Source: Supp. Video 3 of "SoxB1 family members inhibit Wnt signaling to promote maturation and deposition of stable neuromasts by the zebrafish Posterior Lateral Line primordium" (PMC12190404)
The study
The authors examine what Sox1a, Sox2 and Sox3 do in the posterior lateral line primordium, a cell cluster that migrates under the skin of the zebrafish embryo and deposits sensory organs called neuromasts.

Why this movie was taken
It is a close view of Wnt activity and cell shape in live embryos. Left: control morpholino. Right: sox2 MO1/sox3 morpholinos, knocking down Sox2 and Sox3. Top: cell membranes (cldnb:lyn-mScarlet, inverted grey). Middle: Tcf/Lef-miniP:d2EGFP Wnt reporter, warm colours meaning high intensity. Bottom: merge. Circles mark neuromasts, blue for the first deposited and red for the next. Spinning-disk confocal projections, imaging begun at about 24-25 hpf; the printed clock runs from 00:00 to 09:30 (apparently h:min), about 15 min per frame in this file. The stage was shifted by hand during imaging. Scale bar length not stated.

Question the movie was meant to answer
Does Sox2/Sox3 knockdown change where the Wnt reporter is active in the primordium, how the primordium migrates, or what becomes of the neuromasts?

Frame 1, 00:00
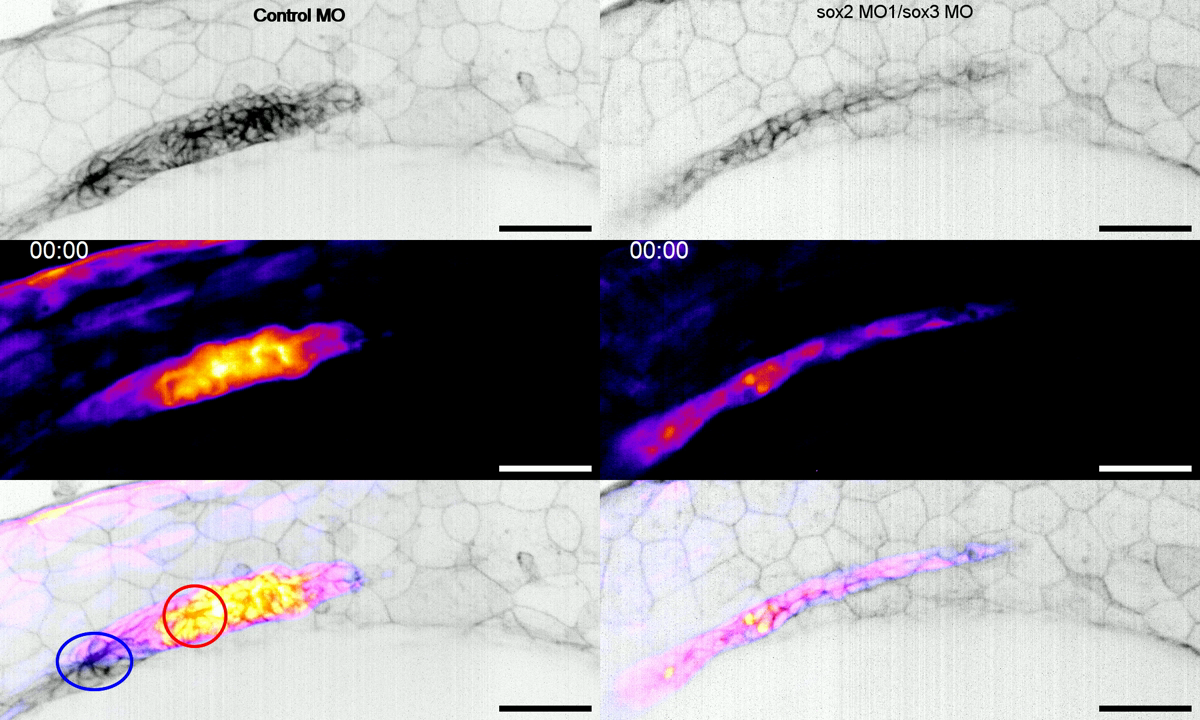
The posterior lateral line primordium is a cohesive group of epithelial cells that crawls tailward between the skin and the underlying tissue, here above the yolk, beneath large polygonal skin cells. Other work shows that the cells follow a stripe of Cxcl12a. Wnt signalling dominates the leading domain, maintaining progenitors and inducing Fgf ligands. Fgf signalling farther back makes cells constrict their apices into rosettes, which slow down and are deposited as neuromasts once Wnt activity falls. The experiment asks whether Sox2 and Sox3 help set that Wnt boundary.

The control primordium is already patterned. Membranes converge on dense foci, as expected of rosettes, and Tcf/Lef reporter output is strong through the middle and front but falls toward the rear, where the future first neuromast (blue) sits. The next one (red) still lies within the high-reporter region. Because d2EGFP outlives the signal that induced it, cells there may already be lowering Wnt. The dimmer tip may simply be thinner.

The double-morphant primordium is thin and strung out, with few clear foci and weaker, patchy reporter that continues into its blurred rear. This could reflect altered patterning, fewer cells, developmental delay or general morpholino effects; one starting frame cannot separate them.

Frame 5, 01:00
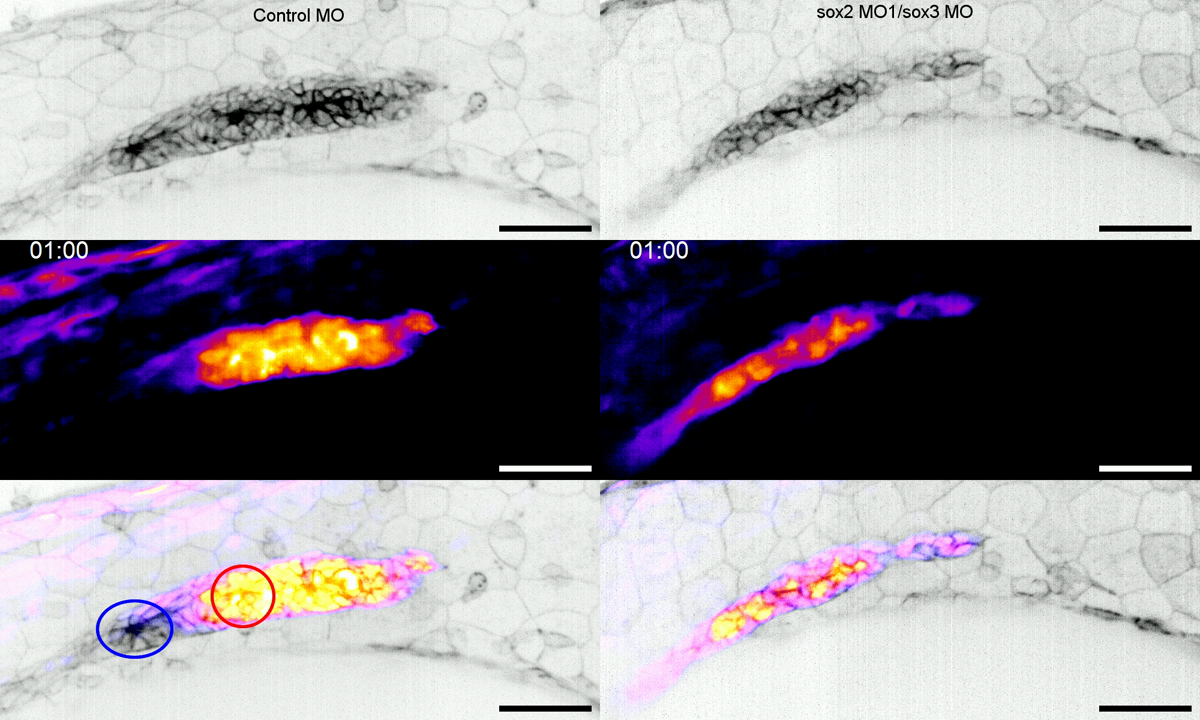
The control primordium is advancing and stretching as a unit. Judged against the overlying skin cells, because the stage was shifted early on, its leading cells crawl tailward by roughly one and a half scale-bar lengths, while the rear rosette (blue) follows by a little over one and is not yet deposited. That rosette tightens around a dense membrane focus, consistent with apical constriction. It now has almost no Wnt reporter, whereas the next rosette (red) keeps pace with it and has a clear focus but stays bright. So rosettes assemble here while d2EGFP is still high; reporter loss comes later, though its lifetime delays the readout.

The double-morphant primordium barely advances at its tip. Its rear barely moves either, gaining less than a fifth of a scale-bar length, so cells bunching into a thicker body behind a thin leading strand probably reflects rearrangement, helped by a sharper focus, rather than the rear catching up. Reporter rises in that body and is strongest near its rear, with no reporter-poor rosette like the control's. This fits failure to restrict Wnt after Sox2/Sox3 loss, but delayed development or blurred rear cells coming into focus could contribute.

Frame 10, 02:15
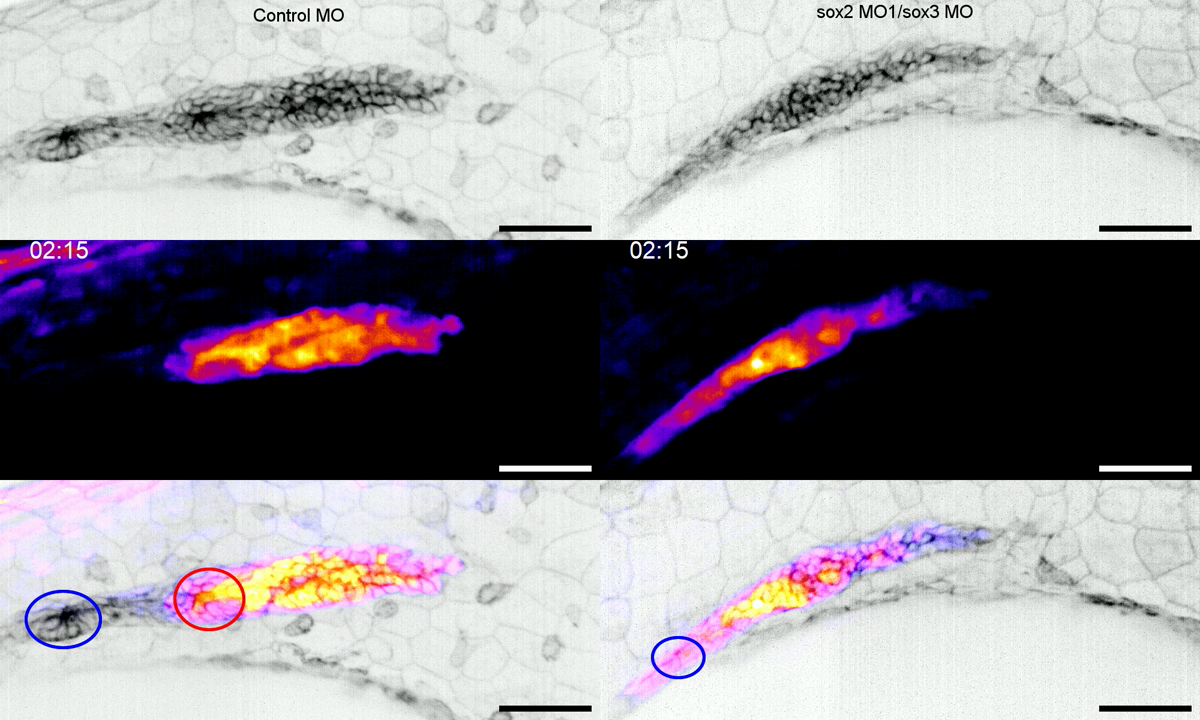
The control primordium is now starting to deposit its first neuromast. The leading cells keep crawling tailward, by roughly two scale-bar lengths relative to the overlying skin, while the blue rosette slows. Most of the separation comes after about 01:45, when the cells between the blue and red rosettes thin into a stretched chain. The blue rosette stays compact and reporter-negative. In the red rosette, the trailing cells are dimming while its front stays bright, so the reporter boundary is moving forward through a rosette that formed earlier. This probably reflects Wnt shutting off from the rear, with d2EGFP decaying behind it.

The double-morphant tip hardly advances, while brighter cells behind it move forward and fill the thin strand into a continuous taper. The future neuromast (blue) is a spindly, reporter-positive region with no clear rosette. The rear sharpened with a focus change at about 02:00, which corrects my earlier reading: reporter peaks mid-cluster, with a weaker tail behind. That persistence fits poor Wnt restriction, but delay remains possible.

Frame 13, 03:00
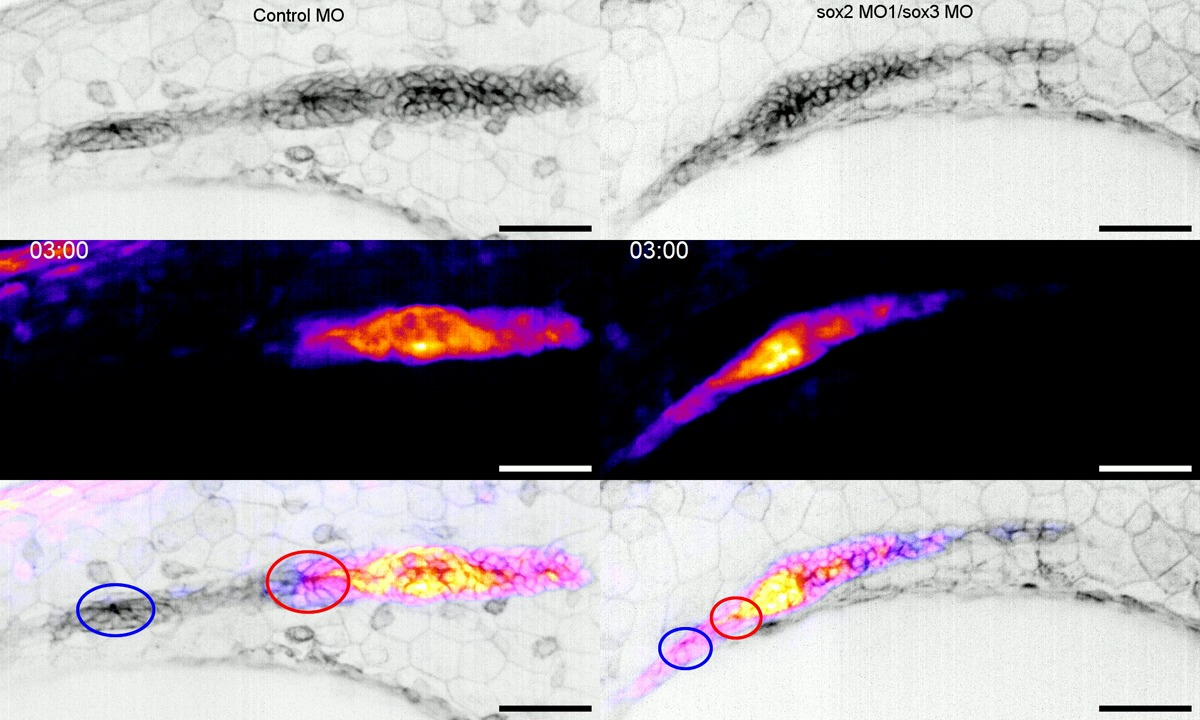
The control primordium is still paying out its first neuromast: the front crawls more than a scale-bar length while the blue rosette, still creeping tailward at less than half that speed, lengthens along its path. The chain between blue and red stretches steadily, so deposition looks like gradual slowing rather than a sudden release. Reporter is now low in the rear of the red rosette as well, though its membrane focus persists. Ahead of it, cells condense around another focus within the brightest reporter, again placing rosette assembly before reporter loss.

The double-morphant tip now advances nearly a scale-bar length, so its earlier near-standstill was not permanent. The bright body follows only a little, leaving a thin, almost reporter-free leading chain; some of those cells may have been out of focus before. Membranes condense in the body near the reporter peak, perhaps an early rosette. The blue and newly marked red regions stay close together and reporter-positive, without clear rosettes. This fits poorly restricted Wnt, or delayed maturation, and shows that the high-reporter zone does not extend to the tip.

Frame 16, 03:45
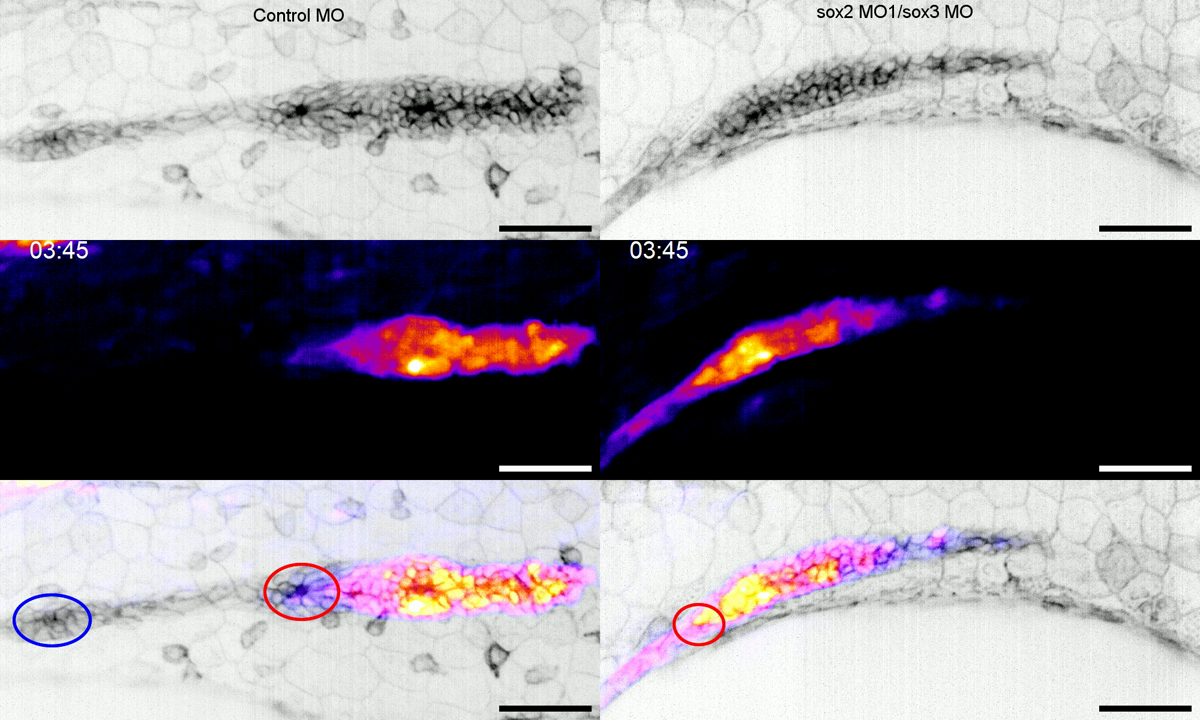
The control primordium now separates reporter loss from deposition: the red rosette's centre goes almost reporter-negative, to about a tenth of the primordium's peak, and its membrane focus sharpens, yet it still travels nearly as fast as the cells ahead. Against the overlying skin, the visible front and the red rosette both advance more than a scale-bar length. Blue still creeps at about half red's speed, so the chain between them lengthens. Low Wnt output therefore precedes slowing here, probably allowing maturation while the rosette is still carried. Ahead, another compact focus persists in the brightest reporter. Leading-domain reporter brightens and red's drops most steeply at the same last time point, so a focus change may sharpen both.

The double-morphant front gains little ground, and its red region is nearly stationary yet still at about a third of the peak reporter. High reporter spreads forward through the body, while the earlier membrane condensation has not become a sharp focus, weakening my early-rosette reading. Blue is no longer marked in the blurred rear; that alone does not show neuromast loss. Persistent Wnt with poor rosette assembly fits, as does delay.

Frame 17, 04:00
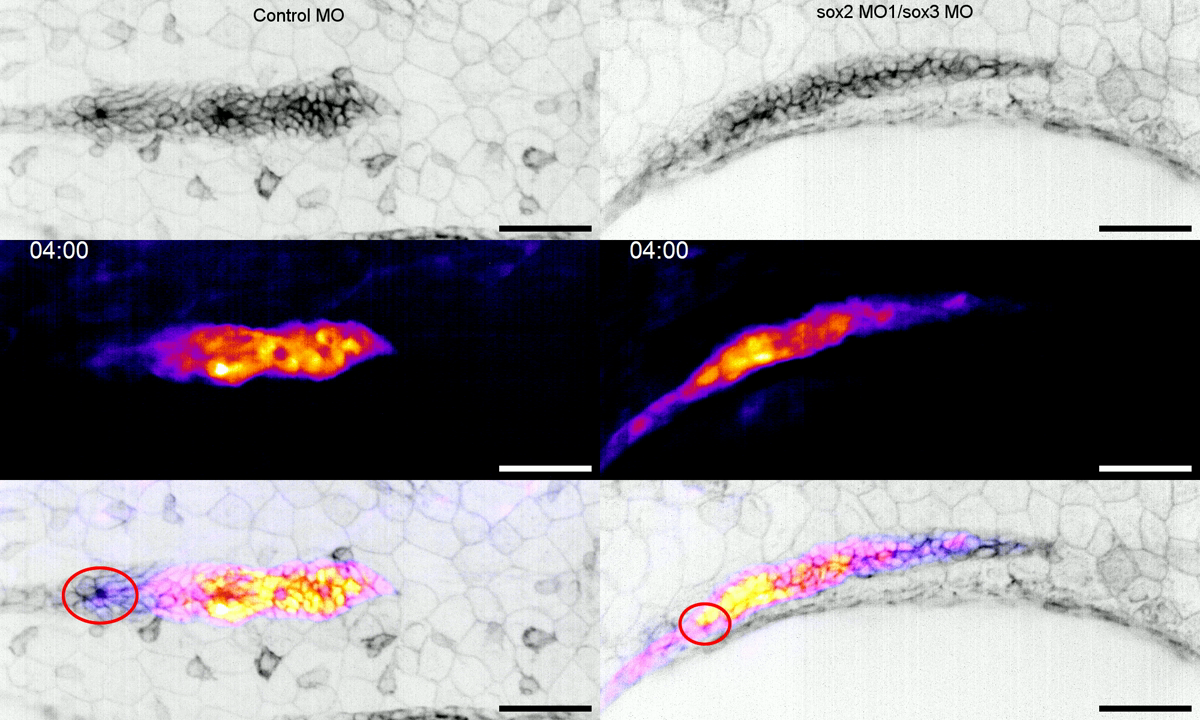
The control primordium is carrying two assembled rosettes as one unit. The stage was shifted, but against the skin the reporter-poor red rosette and the focus inside the high-reporter zone both move tailward by about a third of a scale-bar length. Low Wnt output has therefore still not slowed red; blue is simply out of view. The true tip is now visible, and it lay beyond the field at 03:45, so my earlier "front" was leading-domain cells near the field edge. Behind the tip, small rounded cells without a clear rosette keep strong reporter, as expected of Wnt-maintained progenitors. The tip itself tapers and reads dimmer, probably in part because it is thin. A few low-reporter cells among bright ones suggest uneven output.

The double-morphant tip gains only about a tenth of a scale-bar length, while reporter-positive cells thicken the chain behind it. The red region remains reporter-positive and no sharp apical focus forms, so motility persists but patterning still looks impaired or delayed.

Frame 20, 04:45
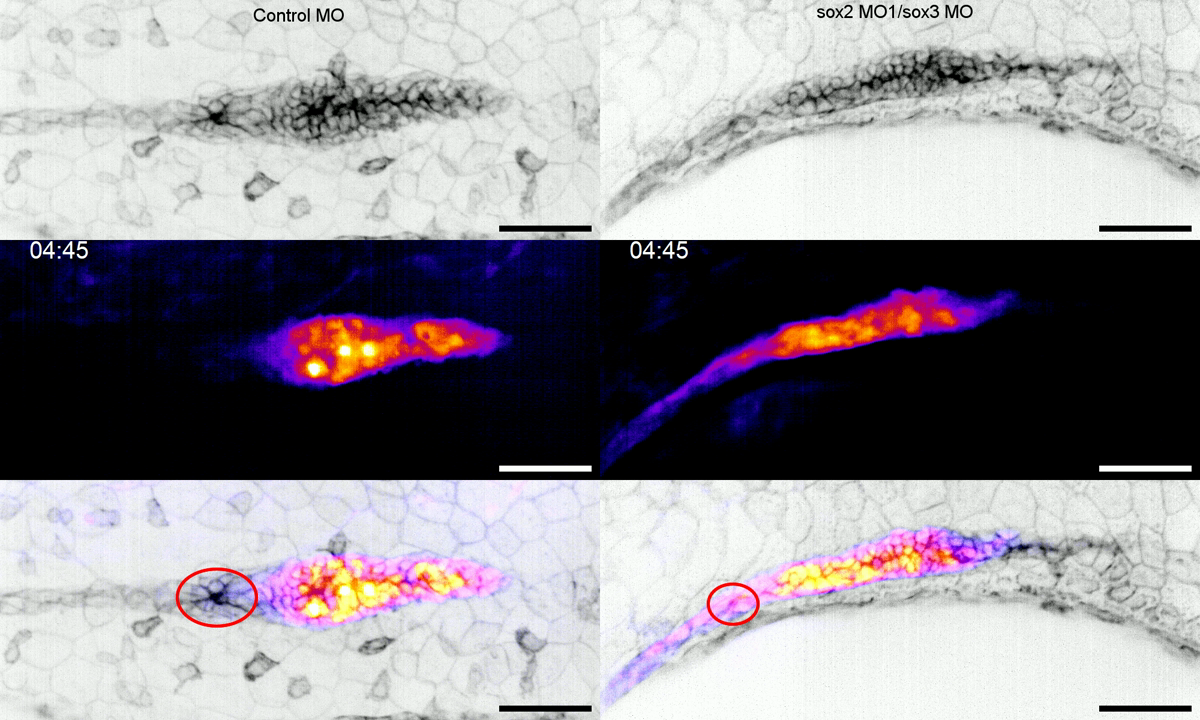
The control primordium is migrating at full pace while changing shape inside. Against the skin, the tip and the reporter-poor red rosette each advance about 1.3 scale-bar lengths, so red is still carried and low Wnt output alone does not trigger slowing. The brightest cells of the middle lag slightly. The leading domain draws out into a slender, reporter-positive taper, while cells behind it crowd into a broader mass where the earlier single focus is less distinct. Probably front cells pull ahead as those behind rearrange.

The double-morphant collective also moves now: the tip gains roughly half a scale-bar length, and reporter-positive cells pile into the leading strand, condensing membranes without a clear rosette. The red region advances less than the bright body. It falls behind in a thinning tail and dims, though reporter remains. Wnt output can therefore decline at the rear here, which tempers my persistent-Wnt reading; the decline is weaker or later than in control, and cells trail without an obvious rosette.

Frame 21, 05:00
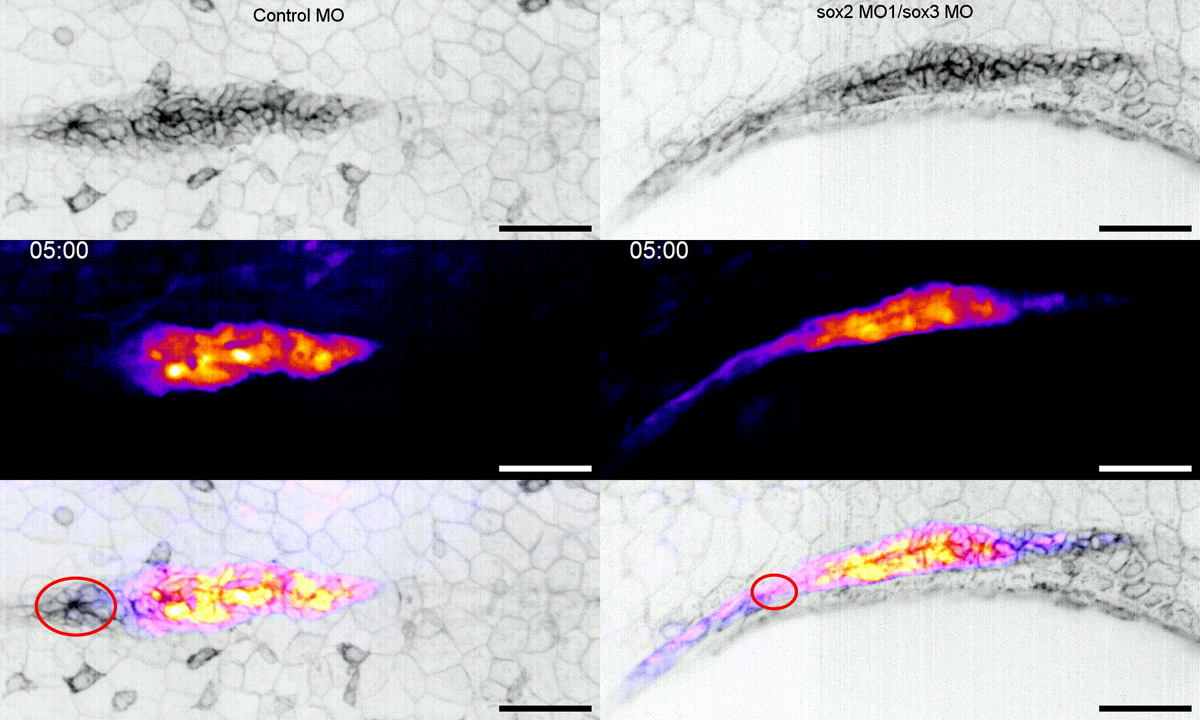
The control primordium is still migrating as one coupled unit, despite its sharp internal difference in Wnt output. The stage was moved again, but against the skin its tip advances about half a scale-bar length, and the almost reporter-negative red rosette slightly less. The high-reporter zone's rear edge keeps pace with red, so no chain has opened between them. Deposition of red has therefore not begun, about an hour after its reporter became very low. Ahead of it, cells elongate along the migration axis and the broad middle slims, probably by neighbour rearrangement, while remaining strongly reporter-positive.

The double-morphant body shortens as its rear and the red region move up by about a third of a scale-bar length, while its tip barely gains. Red therefore keeps pace with the body's rear this time, still reporter-positive and without a focus. Membranes condense along the body's midline rather than at discrete points, perhaps reflecting poorly focused apical constriction. Leading-chain cells now show weak reporter, though better focus may contribute.

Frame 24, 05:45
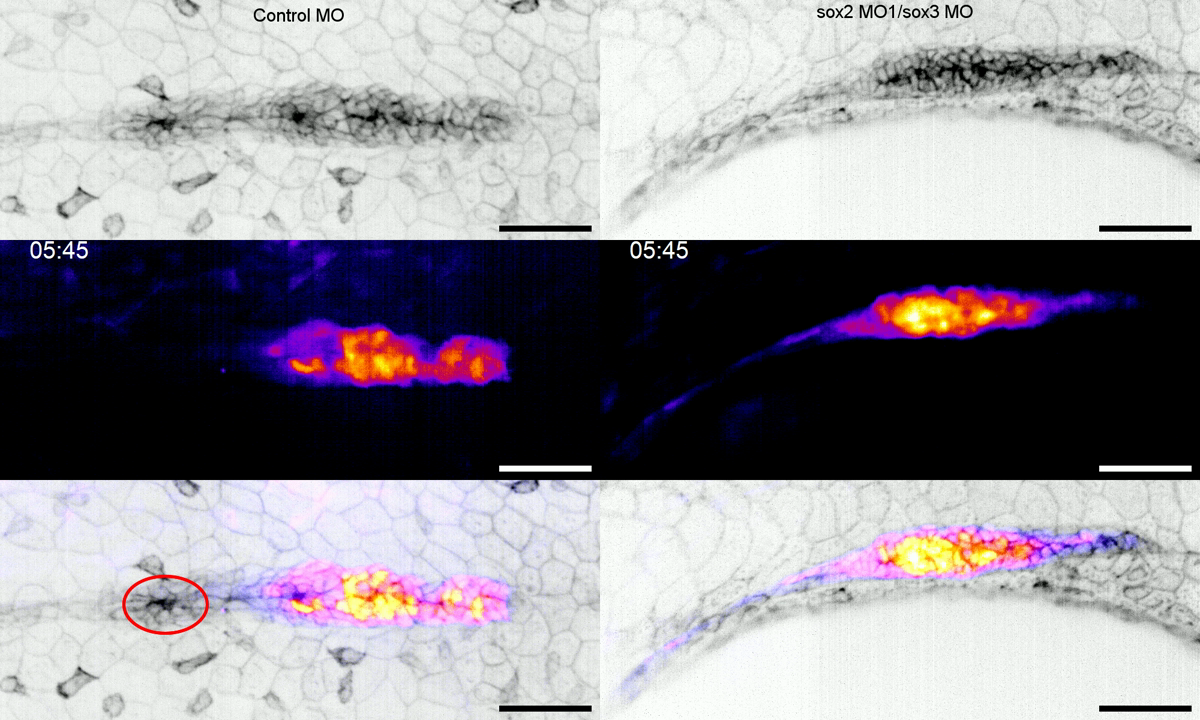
The control primordium is now beginning to deposit the red rosette, about an hour and a half after its reporter became very low. Against the skin, red advances about one scale-bar length, while the front gains about one and a half. Red slows after about 05:15 and the cells ahead of it stretch into a chain. The crowded mass has resolved into two compact foci. Reporter is falling in the rear one, although one flank stays bright, so Wnt shutdown appears uneven as it advances through the next rosette. Low Wnt output again precedes slowing, perhaps permitting it without triggering it.

The double-morphant body compacts: its rear advances more than half a scale-bar length while its tip barely gains. Reporter peaks in the rear half of the body, and membranes form a cobblestone without a clear rosette focus. The midline condensation I noted has faded, so it was not a stable apical arrangement. Trailing cells thin into a dim, still reporter-positive strand. Red is no longer marked there, but its cells' fate is unclear.

